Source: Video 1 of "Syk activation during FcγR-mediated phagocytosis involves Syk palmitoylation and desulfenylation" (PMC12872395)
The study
The authors work with macrophages that take up IgG-coated particles through Fc gamma receptors, and test how chemical modifications of cysteines in the kinase Syk relate to its activation. One of these modifications is an oxidation, so they also follow hydrogen peroxide (H2O2).

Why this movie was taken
It films wild-type RAW 264.7 mouse macrophages; a companion movie films cells lacking Syk. Cells carry LifeAct-HyPer7, an H2O2 sensor that binds actin filaments. Antibody-coated sheep red blood cells were added at 37°C; they carry no sensor. Recording began when a red cell contacted a macrophage: live confocal, one image every 20 s for 10 min. Each image is a computed ratio (emission 530 nm, excitation 490 nm over 420 nm), with weak signal thresholded out to black. Colour shows the ratio (0–1), higher meaning more H2O2; the colour key is in the paper's figure, not in the frames. No clock or scale bar is visible in the first and last frames.

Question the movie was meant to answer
Does the H2O2 signal change in a macrophage after it meets an opsonized target, and if so when and where?

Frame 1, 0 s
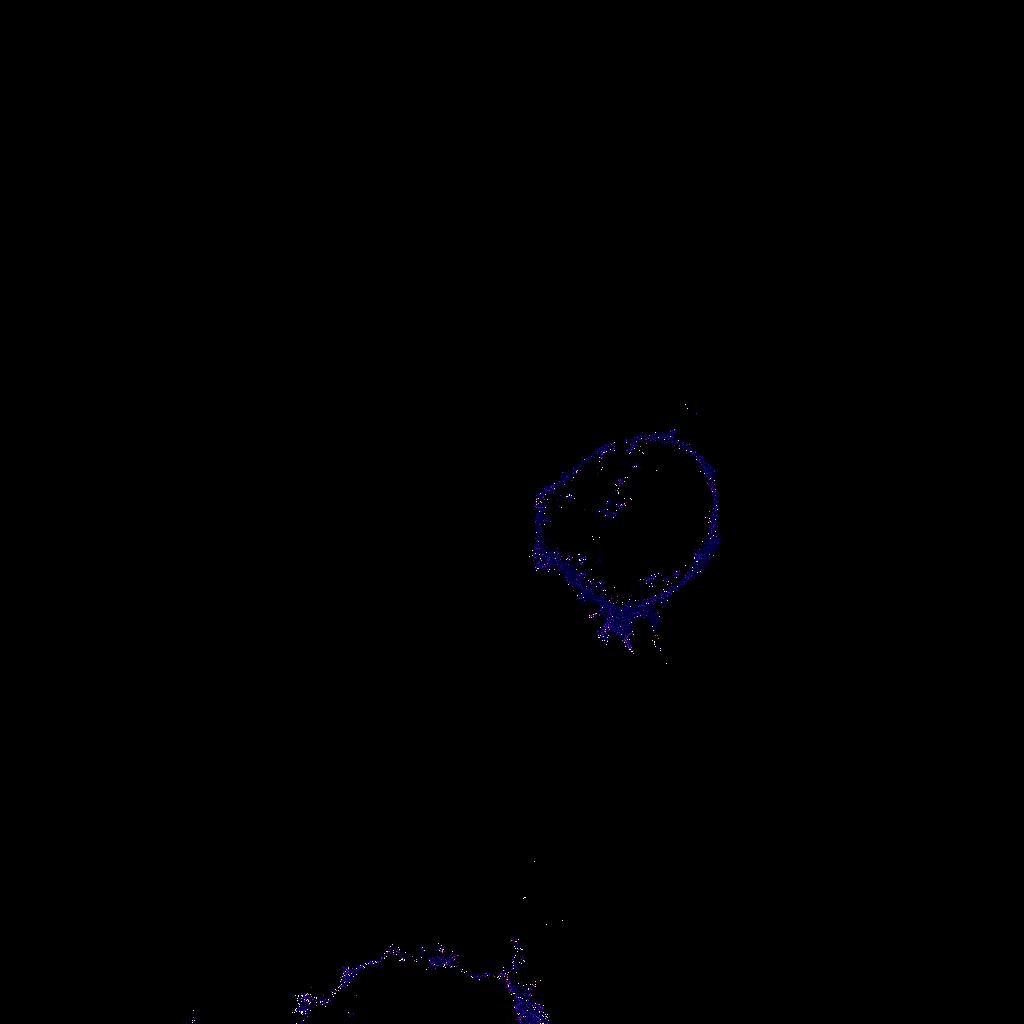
At the moment of contact, the macrophage appears to be near its resting redox state, with H2O2 low along its actin cortex. In other work, IgG on a target clusters Fc gamma receptors, Src-family kinases phosphorylate their ITAM motifs, and Syk docks there and becomes activated. Syk signalling drives the actin remodelling that wraps the target, and helps switch on NADPH oxidase (NOX2 in macrophages). The oxidase makes superoxide outside the cell or in the phagosome; this becomes H2O2, which can re-enter the cytosol and oxidise cysteines, possibly including those of Syk. LifeAct holds HyPer7 on actin filaments, so the sensor samples H2O2 just where the cup would form, and the experiment asks whether contact raises it.

One whole macrophage and the edge of a second show sensor mainly in a thin cortical shell, with a low ratio throughout. The cortex of the whole cell thickens on the side facing its neighbour, where a tuft of actin-rich protrusions extends. These could be exploratory filopodia or ruffles, or an early response to a red cell, which carries no sensor and cannot be seen. Slightly higher values in the protrusion tips and isolated bright pixels are probably ratio noise where sensor is sparse, so I would not call them local H2O2 production.

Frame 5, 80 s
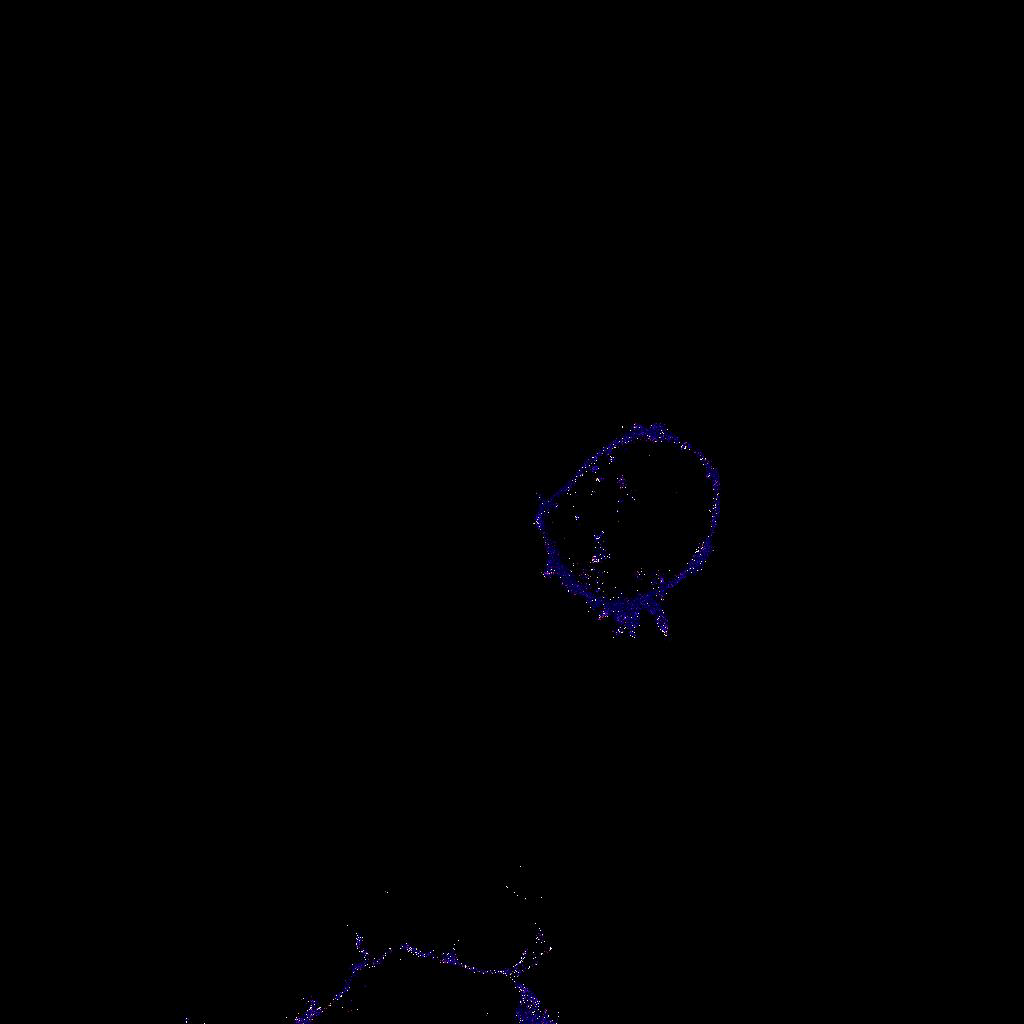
The macrophage keeps remodelling its actin over the first 80 s, but without a clear oxidative response: HyPer7 stays low around the whole cortex, including the actin-rich side with the tuft. Receptor signalling may already be under way, since in other work ITAM phosphorylation and Syk recruitment can begin within seconds to a minute. If so, any H2O2 made so far is too little, or is removed too quickly by peroxiredoxins, to shift the sensor visibly.

The tuft persists while its fingers turn over. Fine extensions reach out at 20–40 s and are gone by 80 s, and one flanking finger becomes more distinct, probably through local actin polymerization and retraction. The neighbour also extends and loses thin processes, so this activity could be ordinary probing. The gap between the fingers looks too narrow, relative to the cell, for a red cell, and no phagocytic cup is recognizable. On the side facing away from the neighbour, the cortex starts to thicken at 60 s and is nearly twice its 20–40 s thickness by 80 s, while the flank does not thicken. Actin is therefore beginning to gather at a second site, possibly under an unseen red cell. Scattered high pixels still lie where sensor is sparse and form no growing patch.

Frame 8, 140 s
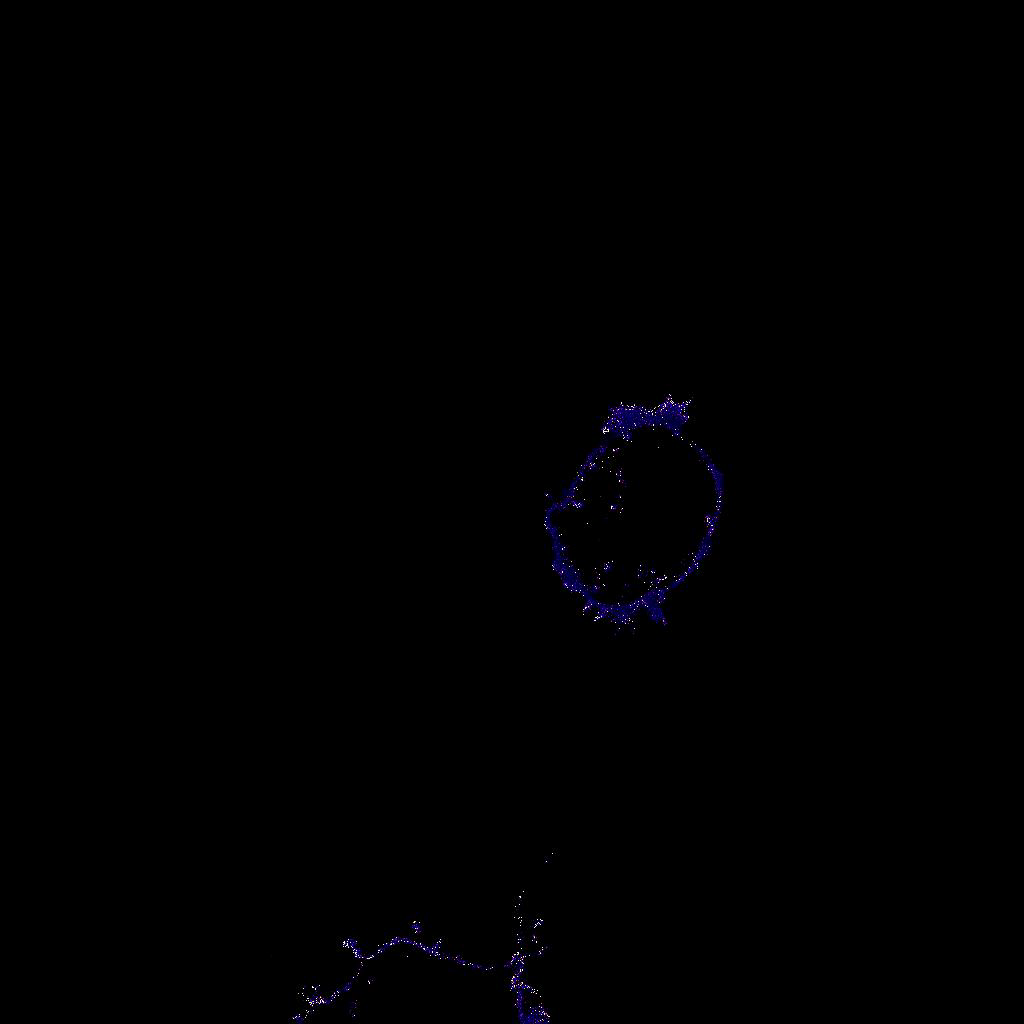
The macrophage now builds a second, stronger actin protrusion, on the side facing away from its neighbour, and this is the best candidate so far for a response to a red cell. A slight cortical thickening there at 80 s sprouts lobes by 100 s, flares into two horns by 120 s, and by 140 s is a broad, actin-dense platform with a shallow dip between the horns. The dip is roughly red-cell-sized relative to the macrophage, so this may be an early phagocytic cup, with Arp2/3-driven branched actin pushing membrane up around a target. A ruffle remains possible, since the target is invisible. The neighbour-facing tuft, meanwhile, shortens, which weakens the case that it was the contact site.

HyPer7 stays low through the body of the new protrusion, where sensor is plentiful; the high pixels are mostly at its thin edge. Actin assembly here is therefore not yet accompanied by a detectable H2O2 rise.

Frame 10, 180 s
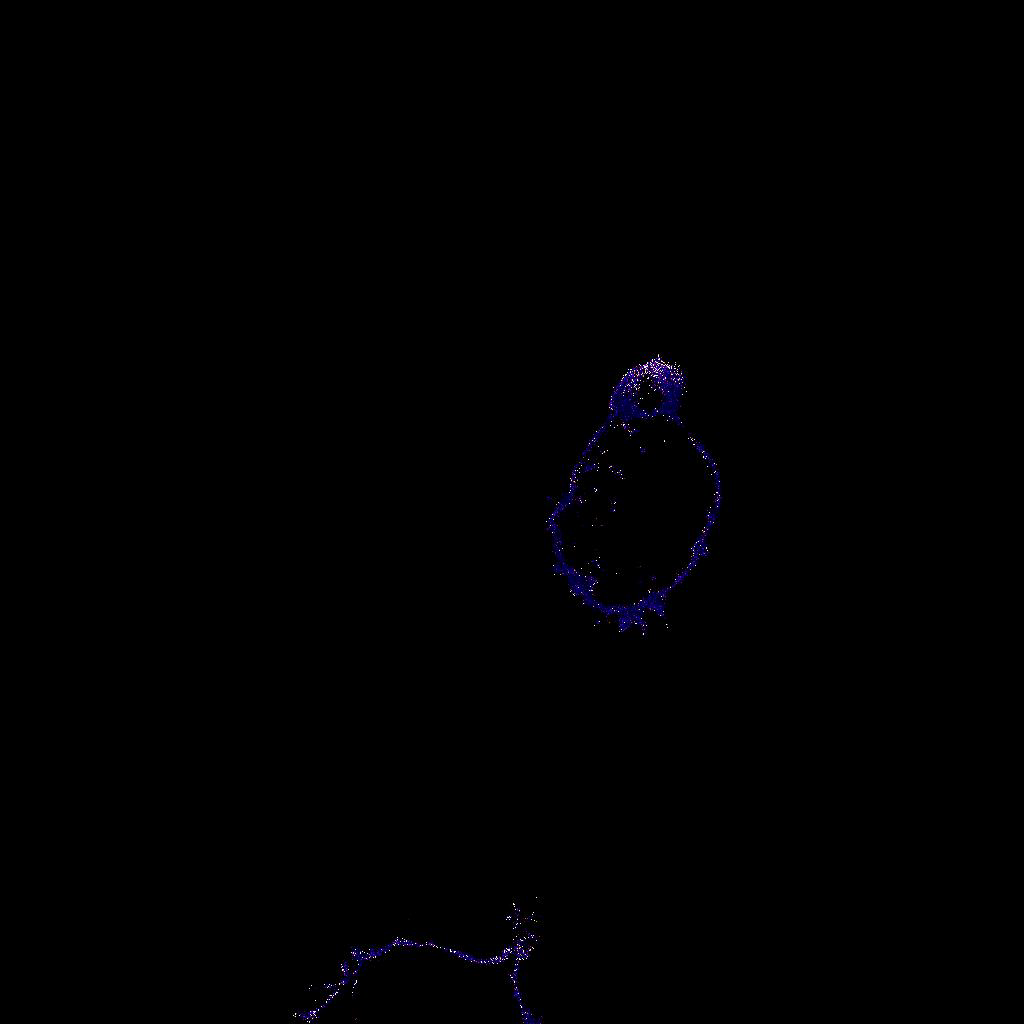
The macrophage now appears to be engulfing a target, which makes the phagocytic cup reading much stronger than a ruffle. By 160 s the two horns have grown into curved arms around the dip, and within another 20 s they meet, leaving an actin ring around a sensor-free centre, presumably the unlabelled red cell. Fc receptors probably zipper the membrane along the IgG while branched actin pushes the rims forward. The ring looks closed in this plane, but that does not prove the phagosome has sealed. Its dark centre is rather small for a red cell, which may be squeezed or cut off-centre.

HyPer7 now shows its first regional rise. High values fill about 15% of the two arms at 160 s, then about 20% of the outer cap where the arms meet at 180 s, while the cup base stays near 2% and then below 1%. Local NOX2-derived H2O2 could explain this. Sensor covers about three quarters of the cap, and its mid-range values rise too, so a few stray bright pixels in sparse sensor do not account for it. Dim sensor or fast movement between the two excitations could still raise the ratio here, so persistence will matter.

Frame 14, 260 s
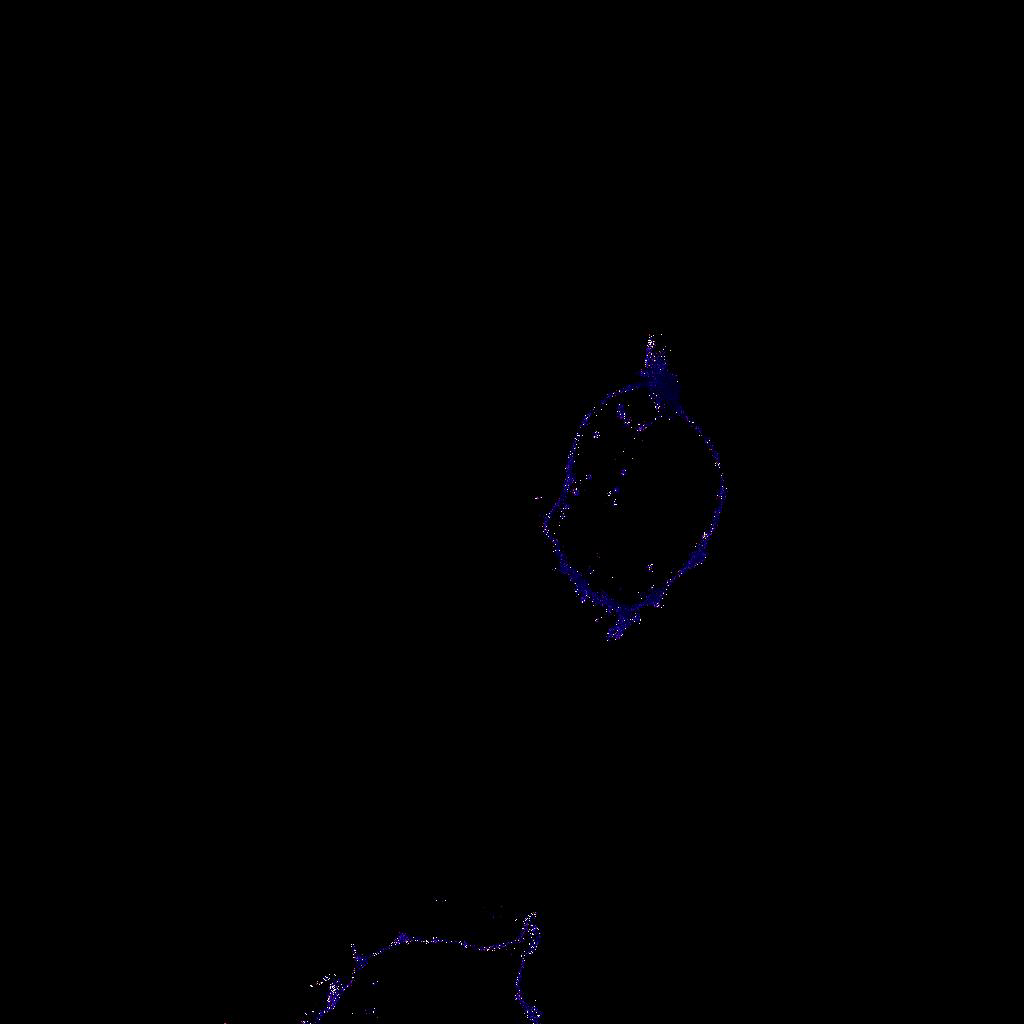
The macrophage completes engulfment: the target moves into the cell body as an apparent phagosome, and the actin that built the cup disassembles. The sensor-free centre widens by over a third by 220 s, to a more plausible red-cell size, easing my earlier worry. Its inner actin coat thins to a fine shell by 220–240 s and is patchy by 260 s, while a smooth cortex now spans the outer side. In other work, loss of PI(4,5)P2 and inactivation of Rac and Cdc42 drive this stripping, and actin lingers longest where the phagosome pinches off (PMC4634337). Here a dense actin tuft with a spike stays on one shoulder. It may mark that closure site, but it also pushes out beyond the former cap by 220 s and stays extended, so assembly probably continues there.

The HyPer7 rise is brief. Some high values remain in the closing cap and shoulder at 200 s and are nearly gone by 220 s; the dense tuft reads low, except at its tip. The cap holds as much sensor coverage at 220 s as at 180 s, so a change in coverage does not explain the fall. A short H2O2 pulse at closure is a reasonable reading, with sensor reduction and LifeAct exchange dispersing it, but motion or dim sensor in the moving cap remains possible. Speckles on the thinning shell resemble those on thin cortex elsewhere, so phagosomal H2O2 is unproven.

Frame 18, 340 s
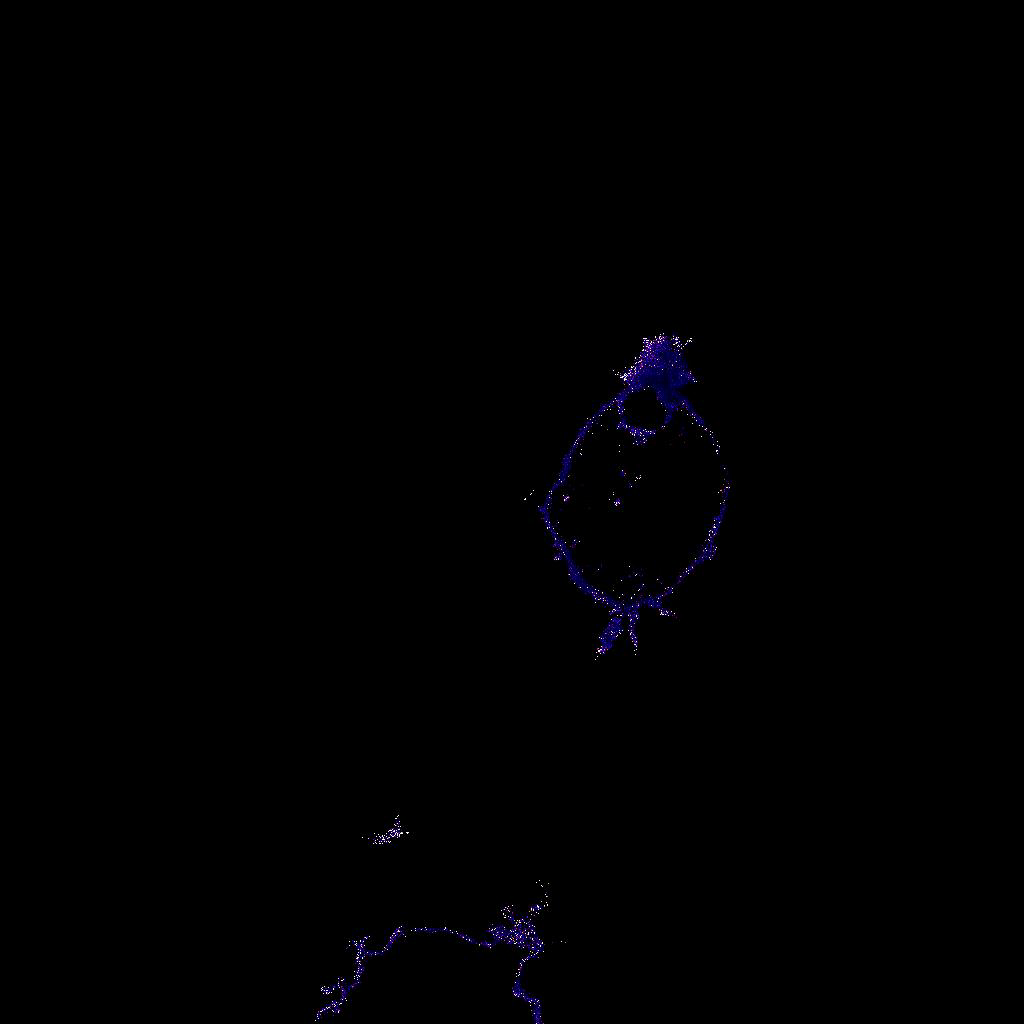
The macrophage steps up actin assembly where it took up the target. The shoulder tuft puts out irregular lobes by 300 s, then broadens into a ruffle-like cap over the phagosome by 320–340 s. Persistent Fc receptor signalling through Rac and Arp2/3 could drive this, perhaps while probing for another target, but no second cup is visible. The phagosome stays beneath the cap, and its shell looks more continuous by 340 s; either actin is returning or the plane has shifted slightly.

HyPer7 shows a second regional rise: about 10% of the cap's outer part reads high at both 320 and 340 s, while its dense base stays below 1%. This is about half as strong as the rise at cup closure and, seen in two frames so far, is no better sustained. It could be local NOX2 output. However, the neighbour-facing fingers, which lengthen and remodel, read at least as high as the cap at 340 s. The neighbour's ruffling corner is similarly speckled without a recognizable cup, and it already carried many high values at the start. Protrusive edges therefore read high away from the uptake site too, through thin sensor or H2O2 made at ruffling membrane. The remaining cortex shows no general rise.

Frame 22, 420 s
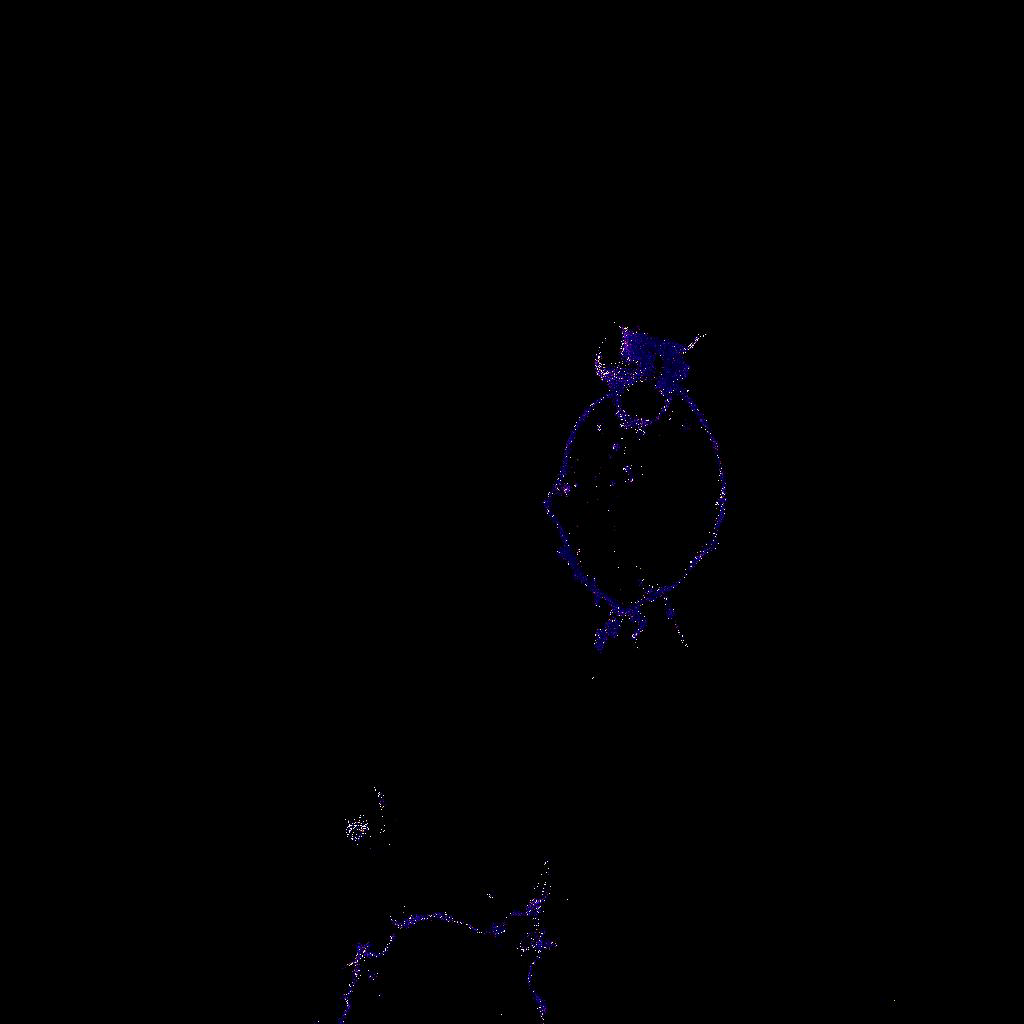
The macrophage keeps its actin machinery running above the phagosome and, by 420 s, may be starting a second cup. The cap changes shape through 360–400 s, then a thin curved arm rises from one shoulder, leaving an open pocket between itself and the cap. Another IgG-coated red cell could be guiding it, but the pocket is only about half the phagosome's width, so a curling ruffle or macropinocytic fold is equally plausible. A small sensor-free gap inside the cap could likewise be trapped fluid or a fold. The phagosome holds its place and size, with a thin, patchy shell.

HyPer7 no longer reads high across the cap's outer part: from 360 s high values shrink toward its margin while its dense interior stays at 1–2%. They gather at the shoulder by 400 s, then along the new arm, about a quarter of which reads high, so the signal follows the advancing edge. Local NOX2 output could do this, but a sparse, shifting fragment near the neighbour reads higher still, without a recognizable target, favouring a thin-sensor effect.

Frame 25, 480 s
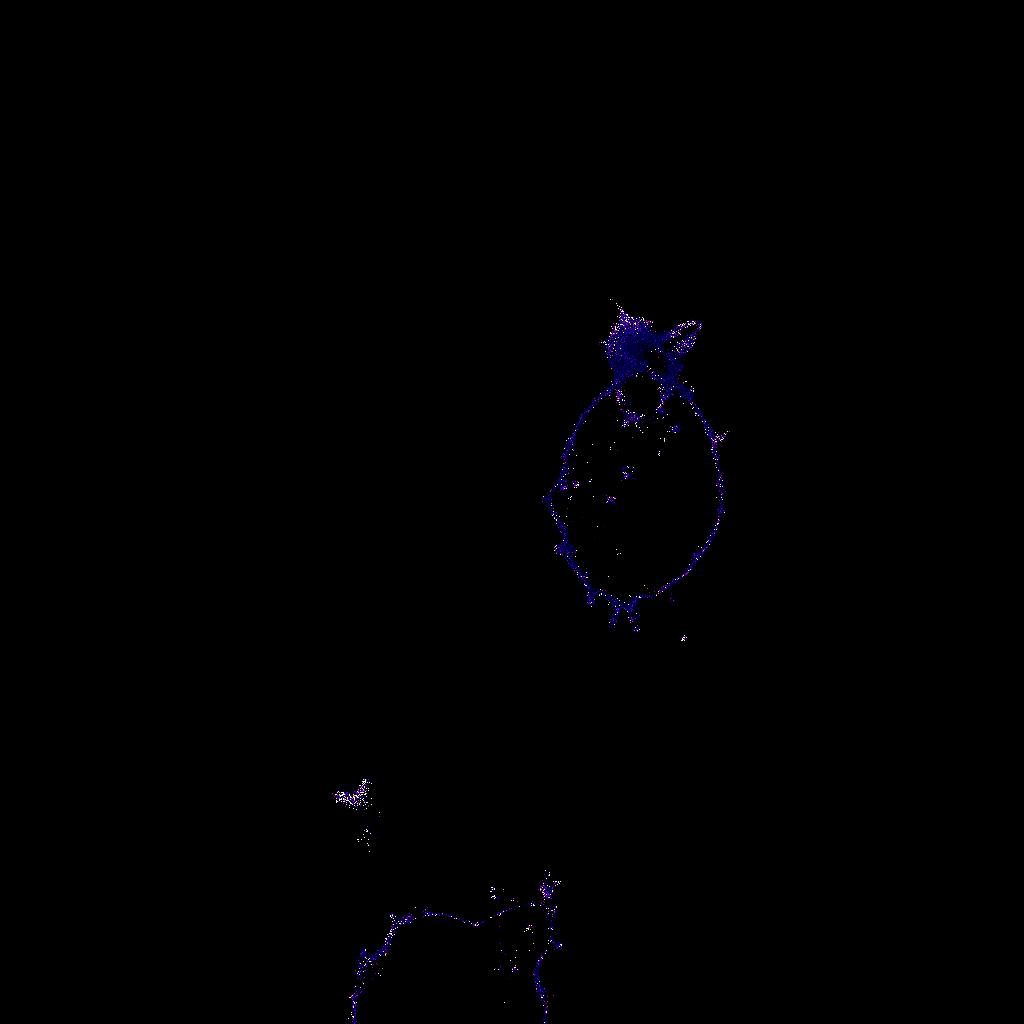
The macrophage keeps ruffling over its phagosome, and the possible second cup does not develop: the curved arm and its pocket are replaced by a filled actin lobe by 440 s. A sensor-free slot lies inside the cap at 460–480 s, but it is irregular and less than half the phagosome's area, so trapped fluid between folding ruffles fits better than a second red cell. On the other shoulder, a thin loop appears at 440 s, is reduced to a short process at 460 s and gives way to a leaf-like flap by 480 s, so Arp2/3-driven protrusion probably continues. The phagosome stays in place while its inner shell breaks into patches, consistent with further actin loss, though focus could contribute. The neighbour-facing fingers shorten.

HyPer7 rises across the new lobe at 440 s, where about 12% of it reads high, and falls to about 4% by 460 s. At 480 s high values lie at its margin and in the flap. The lobe is as fully covered by sensor at 440 s as at 460 s, so sparse coverage does not explain that rise, and a brief H2O2 pulse is possible. Dim sensor in freshly built actin, or fast motion, could do the same, and the flap is thin. The phagosome shell carries only small raised patches, and the rest of the cortex remains low.

